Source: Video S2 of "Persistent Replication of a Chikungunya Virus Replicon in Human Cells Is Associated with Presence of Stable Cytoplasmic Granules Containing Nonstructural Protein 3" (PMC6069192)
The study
The authors made human HuH-7 liver carcinoma cells that continuously carry a noncytotoxic chikungunya virus replicon (self-replicating viral RNA without structural proteins). They use high-resolution microscopy to study the viral nonstructural protein nsP3 in these cells.

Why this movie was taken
It is part of the live imaging of nsP3-containing granules. One untreated replicon cell is filmed at 37°C by instant structured illumination microscopy (iSIM). SNAP-tagged nsP3 is labelled with the red dye BG-TMR-Star; ZsGreen is made from the viral subgenomic RNA and marks replicon-positive cells. The movie opens with a two-colour snapshot (ZsGreen green, SNAP-nsP3 orange), then shows a single-plane time-lapse of SNAP-nsP3 alone in grayscale, and zoomed-in views of a granule with the authors' coloured track overlaid or hidden. Segments follow one another, so the clock may restart. Images are 88 ms apart, to about 17.4 s on the printed clock; they are not deconvolved. Scale bar in the zoomed view 2 µm.

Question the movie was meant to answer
How do nsP3-containing granules behave over seconds in a living cell, and do they all behave alike?

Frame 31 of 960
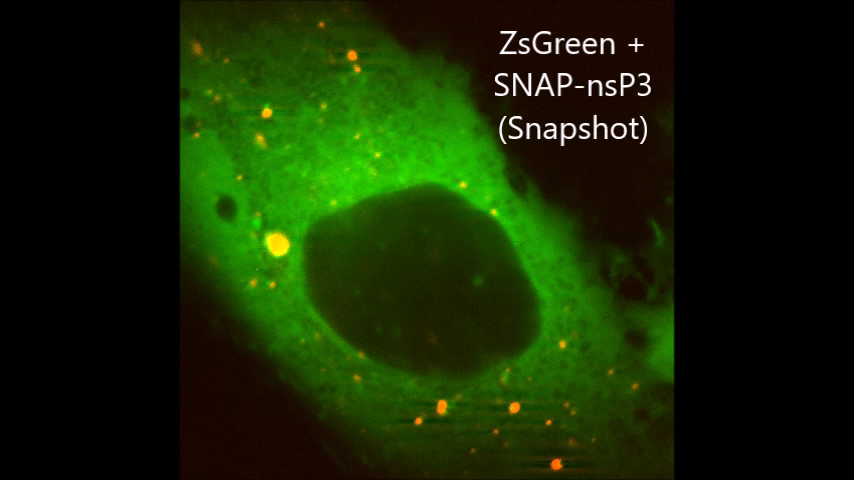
This HuH-7 liver cell is a living host for chikungunya RNA that copies itself but, lacking the structural genes, makes no virus particles. The viral nonstructural proteins nsP1 to nsP4 form the RNA-copying machinery, and the replicase also transcribes the subgenomic RNA that here encodes ZsGreen. ZsGreen fills the cytoplasm, so the replicon has been expressing its subgenomic RNA; it is largely kept out of the nucleus, probably because it assembles into tetramers too large to pass nuclear pores easily.

SNAP-nsP3 is concentrated in discrete cytoplasmic granules rather than spread evenly. In other work, nsP3 uses its disordered C-terminal region to recruit host proteins such as the stress-granule protein G3BP, and some nsP3 sits in replication complexes on membranes, so these granules need not all be one structure. They already differ in size: many small puncta are scattered through the cytoplasm, several larger ones lie toward the periphery, and one very large body sits beside the nucleus. That body is also bright in the ZsGreen channel, perhaps from trapped reporter or signal crossover.

This snapshot shows distribution, not motion. The coming time-lapse asks which granules stay put, jiggle or travel, and whether size or position matters.

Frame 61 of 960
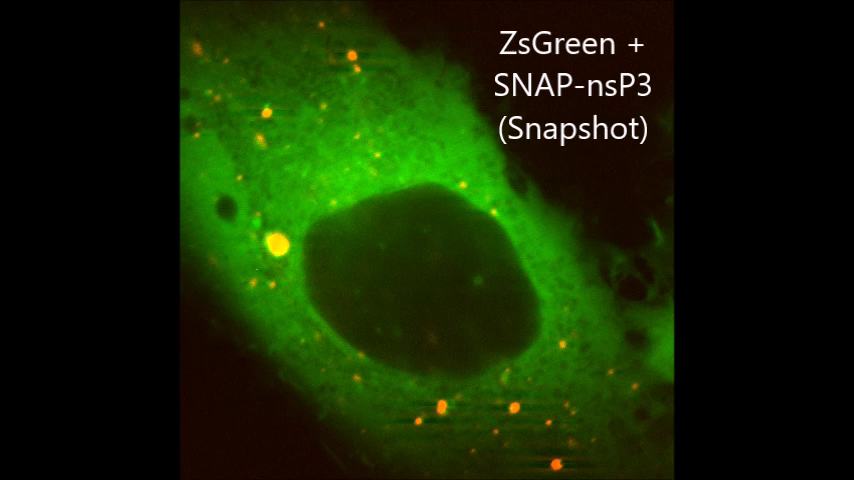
The cell shows no change over this interval because the same two-colour snapshot is still being held on screen. The fixed positions of the nsP3 granules therefore say nothing yet about whether they are anchored or mobile in life.

The still does bear on whether the granules are alike. Granules from the periphery to the perinuclear zone show extra ZsGreen-channel signal of mostly about a third of their SNAP-nsP3 signal, large or small. Such a shared ratio is what crossover or the colour overlay would give, so these granules seem to concentrate nsP3 rather than trap cytoplasmic ZsGreen. The core of the big body beside the nucleus needs no extra ZsGreen either, once the same share is allowed for; only part of its rim is brighter than nsP3 alone would explain. That rim could be a shell of reporter, a degradative compartment or a slight offset between channels, so the body may differ in kind, but the still does not establish it.

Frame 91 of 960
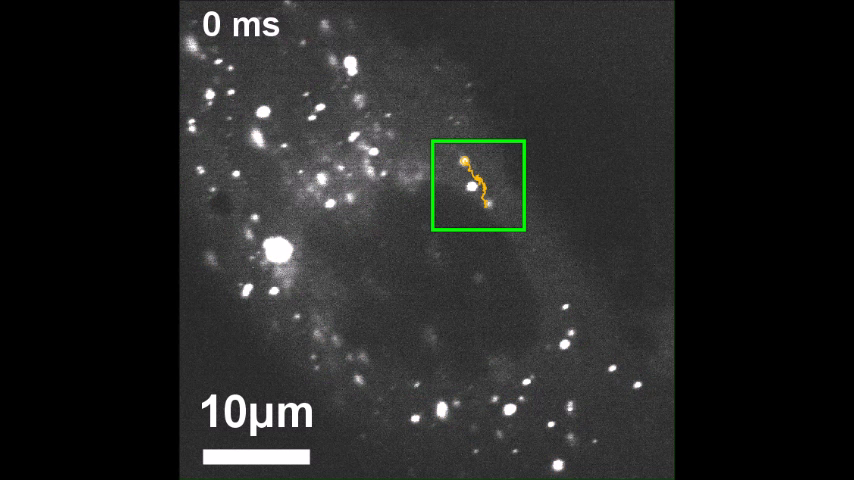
At the start of the live recording, one small nsP3 granule beside the nucleus is singled out as a traveller. Its whole track is already drawn, so the motion itself is still to be seen. The path runs about 5 µm through the thin cytoplasm alongside the nuclear margin, with fairly straight stretches and a tangled section midway. That shape suggests intermittent transport, with runs broken by a pause or local jiggling, probably by motors on microtubules. Cytoplasmic flow or biased wandering is not excluded.

The large granules, including the big perinuclear body and those toward the periphery, sit nearly where they did in the snapshot, so they probably move little. The gap between the two acquisitions is unknown, and small puncta cannot be matched confidently across it. Many more small granules show here, at least partly because the contrast is stretched, which also enlarges the saturated bodies.

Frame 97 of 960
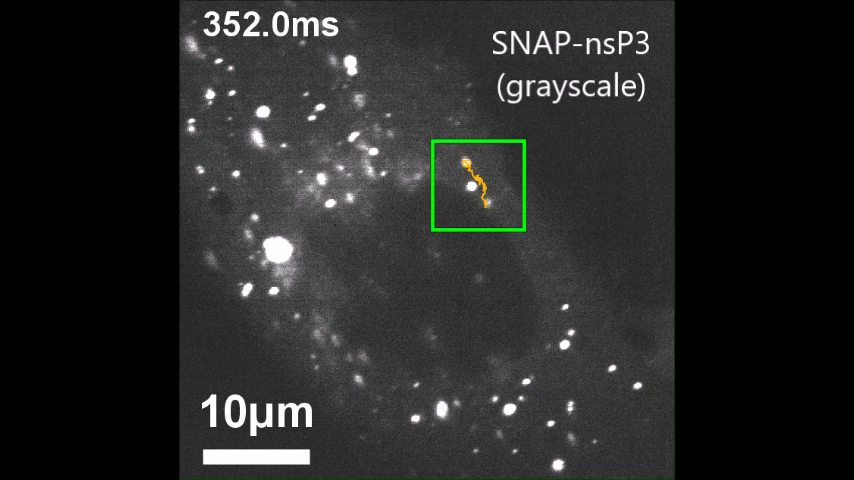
The tracked nsP3 granule has probably begun to move: over about 0.35 s it shifts roughly 0.2 µm along the first part of its drawn path, toward the brighter granule beside the nucleus. That averages about 0.5 µm/s, within the range of microtubule motors. But a granule diffusing at only a few hundredths of a µm²/s could cover the same distance by chance, so this short step cannot yet separate transport from jiggling; sustained steps in one direction would favour transport.

The bright neighbour barely moves, and the big perinuclear body and larger peripheral granules also hold position. The traveller's shift is therefore not drift of the whole cell or stage, and mobility may differ between granules only a few micrometres apart. The still ones may be tethered or confined in crowded cytoplasm, but a third of a second is too short to call them immobile. A separate faint granule already lies near the far end of the path, so it should not be mistaken for the traveller.

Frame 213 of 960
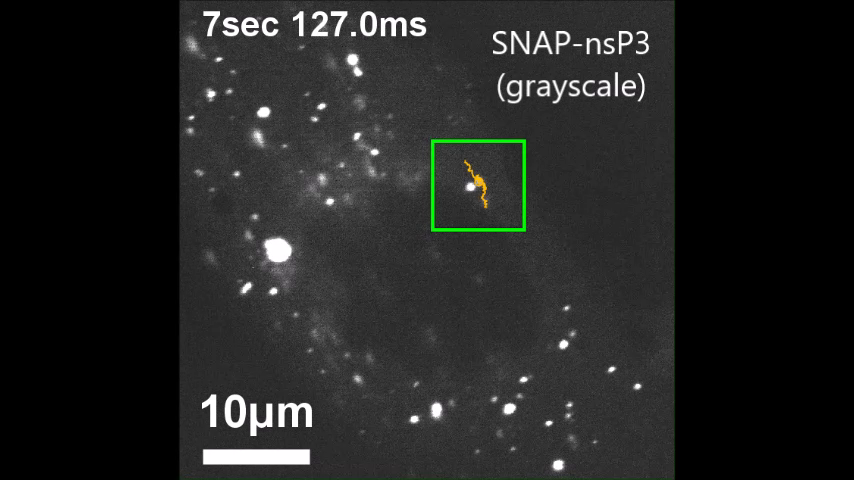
The tracked nsP3 granule makes a sustained run and then stalls. It covers about 2.3 µm along the nuclear margin in roughly 4 s, unevenly but always onward, averaging just over 0.5 µm/s. This favours active transport over chance diffusion, probably by microtubule motors, though flow is not excluded. From about 4 s it makes little headway, staying in the tangled part of its path just under 1 µm from the bright neighbour. The two remain separate; motor detachment, a filament crossing or a transient tether could explain the pause.

The large perinuclear body and the bright neighbour barely move. One large peripheral granule, however, creeps steadily about 0.5 µm, and a touching pair elsewhere at the periphery reorients and separates slightly. Two small granules across the nucleus also begin to part after about 5 s, one shifting about 0.6 µm toward the perinuclear body. Mobility is therefore graded and does not simply follow size.

The general dimming is probably photobleaching, not nsP3 dispersal.

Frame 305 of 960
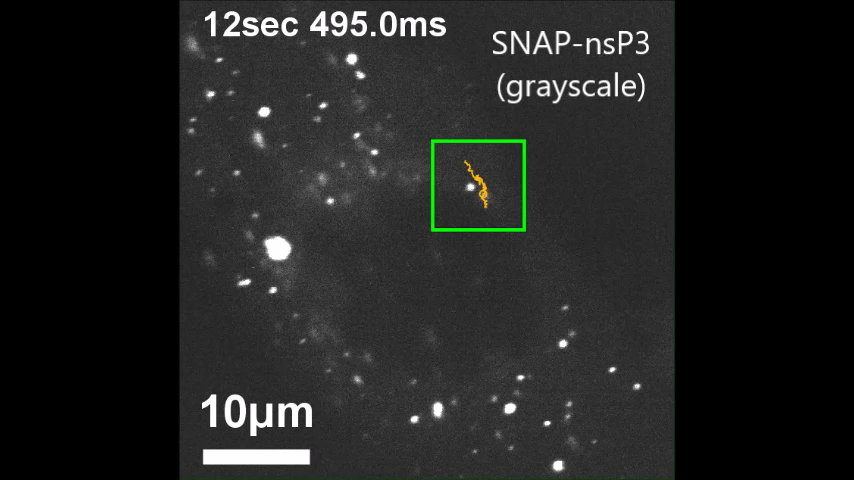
The tracked nsP3 granule ends its pause and travels on. It stays confined until about 10 s, with a brief backward shift near 9 s. The authors' marker then advances about 1.4 µm along the nuclear margin in roughly 2.6 s, in the original direction and again near 0.5 µm/s. The stall, about 6 s in all, was therefore reversible. Resuming with the same heading and speed fits a granule whose motors re-engage the same microtubule, or one of similar polarity, though the filaments are unseen. The bright neighbour stays put, which weakens bulk flow and argues against lasting capture or fusion.

A second granule also makes a directed trip. Across the nucleus, a small punctum moves about 1.1 µm further toward the large perinuclear body at roughly 0.25 µm/s, while its former close companion moves about 0.6 µm the opposite way. Opposite headings from nearly the same spot rule out drift and suit separate transport, though slow pulling is possible. An elongated granule near the big body turns by roughly 30° and shifts about half a micrometre, and the peripheral pair widens from about 1.2 to 1.7 µm. Most others only jiggle, so directed runs seem to be the behaviour of a minority.

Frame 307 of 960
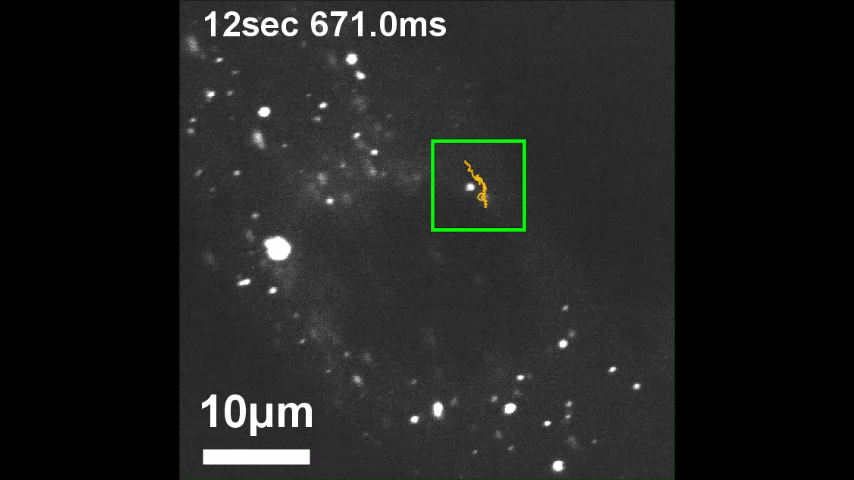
The tracked nsP3 granule is still on its second run, but it moves unevenly. In 0.18 s the authors' marker shifts roughly 0.25 µm, mostly onward along the nuclear margin and slightly sideways. If real, this brief step is about 1.4 µm/s, well above the 0.5 µm/s average reported earlier. Motor-driven cargo often moves in uneven bursts, but thermal jiggling or localisation error on this dim granule could produce a single step of this size, so it is not evidence of acceleration.

The bright neighbour, now about 1.4 µm away, does not shift measurably, and nor do the big perinuclear body and the larger peripheral granules. The step is therefore local to the traveller rather than a movement of the whole cell.

Only about 1 µm of drawn path remains. If it covers the rest of the recording, net progress should soon slow.

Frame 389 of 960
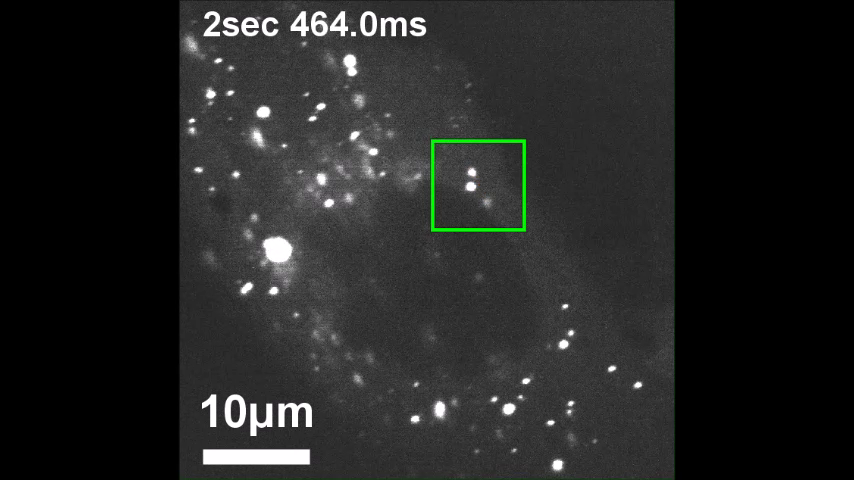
The traveller's second run slows and its track ends. The marker advances about 0.5 µm by 13.5 s, then takes nearly twice as long to cover the next 0.6 µm, ending just after 15 s. Losing its track does not mean the granule dissolved or stopped. It may have left the focal plane, become too dim, or met the faint granule already near the path's end.

The recording has now restarted without the overlay, so the brighter granules are earlier ones, not recovery. At 2.5 s the traveller is a distinct, bright punctum about 1.4 µm from its neighbour, supporting the first run. By the second run it had dimmed more than the neighbour, so bleaching alone may not explain its fading, and the late part of its path, including its continuous identity, is less certain.

The small granule that had travelled toward the large perinuclear body now holds still, so its run too has ended in a stop. The peripheral pair is nearly 1.9 µm apart by 14 s, against about 1 µm near the start of the replay, so the two granules have moved away from each other.

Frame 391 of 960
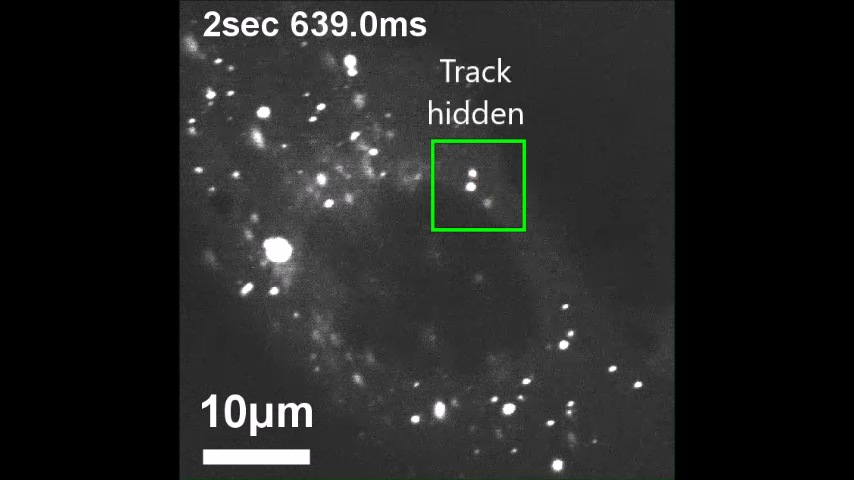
With the track hidden, the nsP3 granule itself can be seen continuing its first run toward the brighter neighbour beside the nucleus. In about 0.18 s it shifts roughly 0.1 µm, mostly toward the neighbour and slightly to one side, so the gap between their centres narrows from about 1.35 to 1.25 µm. That is near 0.6 µm/s, consistent with the probable motor-driven run described earlier, though a step this small is close to localisation error and says little alone. Because this is a replay, it checks the authors' track but is not a second example of transport.

The neighbour holds position and the faint granule beyond it barely shifts, so only the traveller is closing the gap. The two bright granules remain distinct, with no sign of contact or fusion. The large perinuclear body and most other granules show no displacement beyond jitter, as expected over so short a time.

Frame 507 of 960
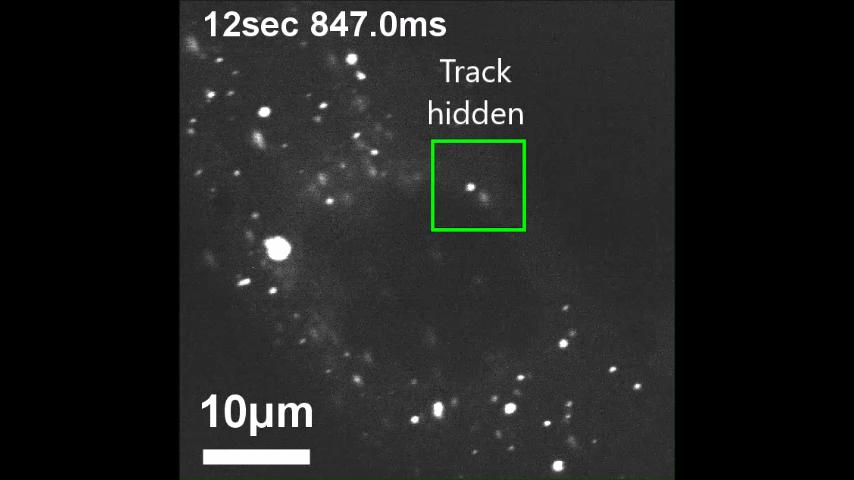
The replayed nsP3 granule finishes its first run, stalls, then moves on, so the three phases in the authors' track are visible in the granule itself. It covers about 0.85 µm by 4.2 s, then ends less than 0.2 µm from there at 9.5 s. By 11.3 s it has moved roughly 0.7 µm further, skirting the neighbour rather than fusing with it. A motor-driven granule that briefly lost its grip or met an obstacle would move this way, though the motors and filaments are unseen.

It is not the only mover. Across the nucleus, a small granule travels about 1.7 µm toward the large perinuclear body between about 5 and 12 s, and one that began about 1 µm from it moves roughly 1 µm the opposite way. Granules around them shift only a few tenths of a micrometre, so directed movement is uncommon here but not unique to the chosen granule.

By 12.8 s only a dim, elongated patch remains ahead, probably the traveller overlapping the faint granule already there. Since the traveller was still sharp at 11.3 s, leaving the focal plane is a likely reason for its fading. Another bright granule above the nucleus blurs and dims by 7.7 s while those beside it stay bright, so bleaching alone cannot explain every loss.

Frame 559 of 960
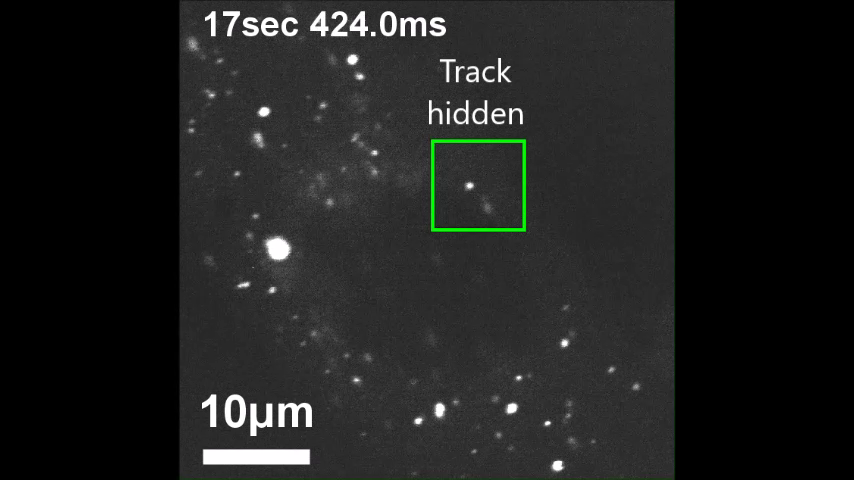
The nsP3 traveller probably keeps moving away from its neighbour as it fades, though its signal is hard to separate from the faint granule ahead. The dim patch holding both shifts its centre about 0.6 µm farther along the nuclear margin by 14.4 s, then only about 0.3-0.4 µm more by the end. This matches the slowing in the authors' track. Overlap with the faint granule blurs the exact path, but a fading traveller that merely uncovered a fixed granule would leave the patch where that granule started, and the patch ends about 0.4 µm beyond it. A granule that drops out of focus as its transport weakens is therefore the better reading.

The bright neighbour shifts only about 0.15 µm and stays sharp. The large perinuclear body holds position, while the elongated granule beside it slides about 0.25 µm, as if loosely tethered. Several small granules above the nucleus dim or blur while others nearby stay distinct, which fits movement out of the thin focal plane as well as bleaching. No other directed run is evident now: the small granule that had travelled toward the perinuclear body stays where it stopped.

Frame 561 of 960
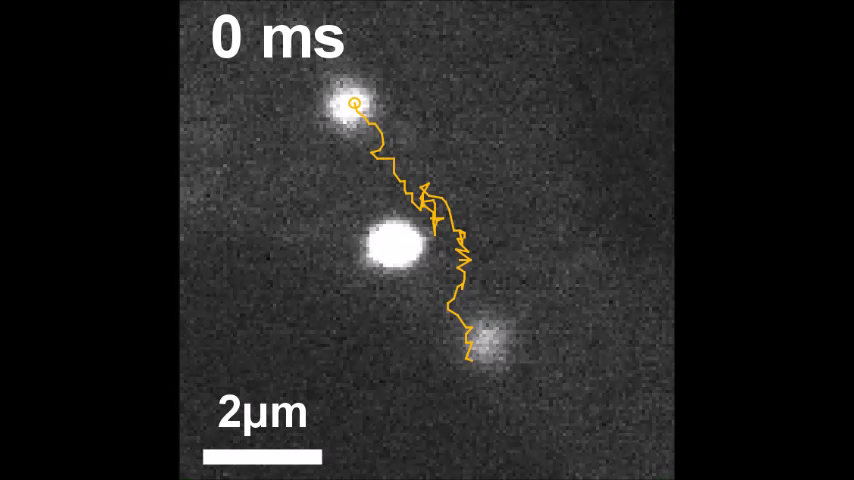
The clock returns to zero, so the nsP3 traveller is back at its start and this zoom is another view of the same journey, not new transport. Its drawn path covers about 4.8 µm net, against an initial gap of roughly 2.5 µm to the bright neighbour. Besides the tangled stall, the path has a short zigzag just after it skirts the neighbour. The full-cell views showed the granule crossing that stretch without stopping, so the zigzag is probably sideways jitter or tracking error on a dimming granule rather than a second pause. Many of its small right-angled steps are close to camera-pixel size, and should not be read as motor steps.

The track passes about 0.7 µm from the neighbour's centre. With both granules blurred and the neighbour saturated, brief contact cannot be excluded, though a lasting merger is not supported.

The faint granule already lies about 2.2 µm beyond the neighbour, next to the path's end but about 0.4 µm short of where the dim patch finished in the last replay. The two signals therefore need not be the same granule.

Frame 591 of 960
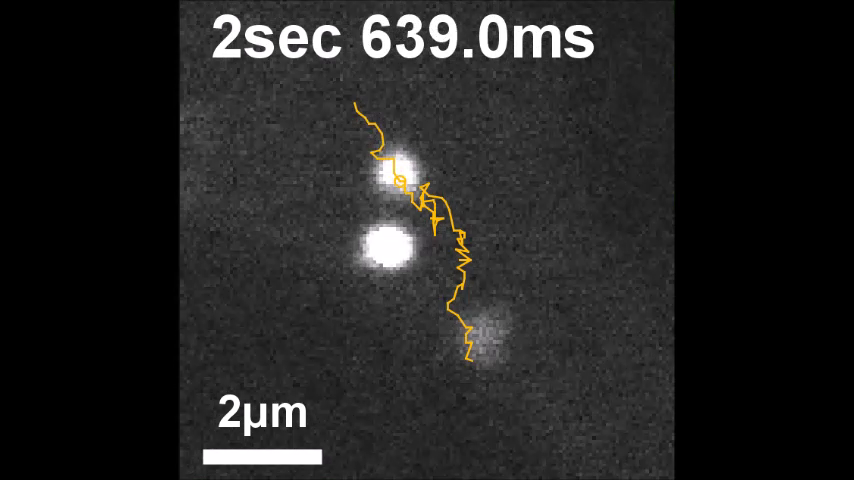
The nsP3 traveller makes its first run at an uneven pace and along a bent path. It covers roughly 0.6-0.7 µm in the first 0.9 s, slows to about 0.3 µm over the next 0.9 s as it turns more directly toward its neighbour, then regains about 0.5 µm in the last 0.9 s, turning partly back. A motor-driven granule that meets crowded cytoplasm, briefly loses some of its motors or follows a curved filament could move this way, though the small sideways hitch in the track alone is near localisation error: the marker itself sits 0.1-0.2 µm off the granule's centre.

The granule also turns from a broad blur into a brighter, more compact spot by 0.9 s. Bleaching cannot brighten it, so it probably rose or sank into the focal plane. Its route is therefore likely three-dimensional, making these speeds minimum values and supporting focus loss later.

The neighbour shifts only about 0.1 µm, so the gap halves to roughly 1.25 µm mainly through the traveller's movement.

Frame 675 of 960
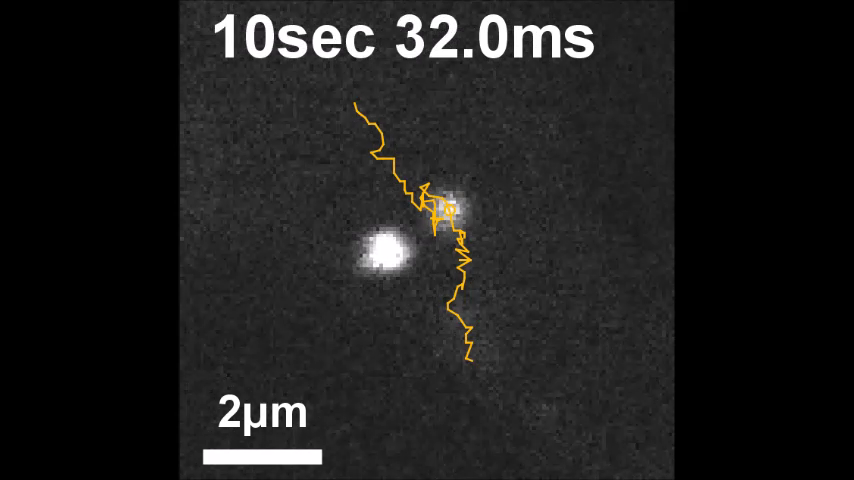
The nsP3 traveller finishes its first run and then stays in a small zone, after one brief excursion. It advances about 0.7 µm by 3.9 s and roughly 0.5 µm farther by 5.1 s, slips back about 0.25 µm by 6 s, holds within about 0.1 µm for the next 2 s, and by 8.8 s is almost back where it stalled. This out-and-back path could reflect a loose tether, local crowding or opposing motors. It stays about 0.9-1.1 µm from its neighbour, with no merger.

The traveller dims and spreads to well under half its earlier brightness near 5 s, then sharpens and brightens by 8.8 s; recovery rules out bleaching alone and suggests it dipped out of focus and returned. Part of its backward shift near 9 s is shared by the neighbour, so some of that step is local cytoplasm or stage movement. By 10 s the gap has widened to about 1.25 µm, probably as the second run begins.

The faint granule ahead has almost disappeared by 10 s, so little of any signal later seen at the path's end should come from it unless it refocuses.

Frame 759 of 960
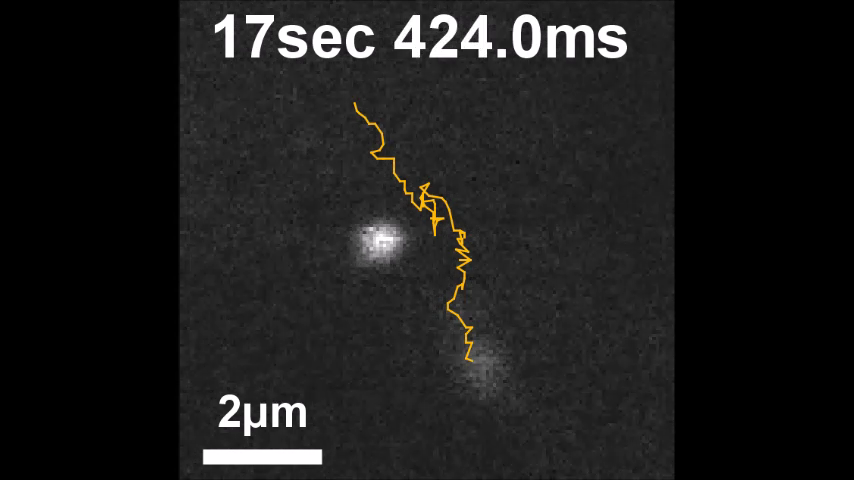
The nsP3 traveller resumes its run, passes its neighbour and probably travels to the end of its path. The authors' marker averages about 0.5 µm/s to 11.3 s, speeds up to nearly 0.8 µm/s around 12 s, then slows to about 0.35 µm/s by 15 s. Meanwhile the neighbour shifts only about 0.2 µm, so this is not whole-cell drift. Uneven motor engagement or crowded cytoplasm could produce such pacing.

The granule blurs into a faint, elongated patch, but the patch advances with the marker. Almost nothing shows near the path's end at 12.5 s, yet by 16 s a patch sits just beyond it, then slips back about 0.25 µm in the last second. Signal arriving there favours continued transport, though a second granule refocusing or overlapping is not excluded.

The patch outlasts the track, so the granule probably went out of focus rather than dissolving. The neighbour also dims at 12.5 s and partly recovers by 13.7 s, so some of the focus change may be shared by cell or stage rather than the traveller's own descent.

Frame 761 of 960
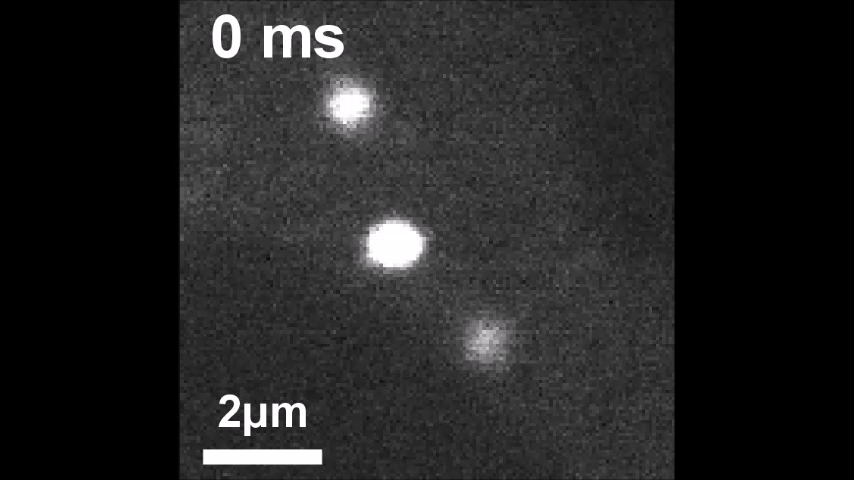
The recording returns to zero with the track hidden, so the nsP3 traveller is back at its start and this is a replay, not reverse transport. Comparing the last moment with the first shows what 17.4 s did. The traveller's starting site ends up empty, while the neighbour ends only about 0.2 µm from where it began. One granule has therefore relocated relative to another in the same patch of cytoplasm, as expected of motor-driven cargo beside a confined or tethered granule.

Three granules are distinct at the start. At the end the neighbour and one faint patch are clear, and a still weaker trace lies behind the patch, nearer the neighbour. The patch lies roughly 0.45 µm beyond the faint granule's starting point, in a different direction from the neighbour's shift. That favours arrival of the traveller there, with the weak trace being the faint granule now bleached or out of focus, though the faint granule could itself have drifted that far.

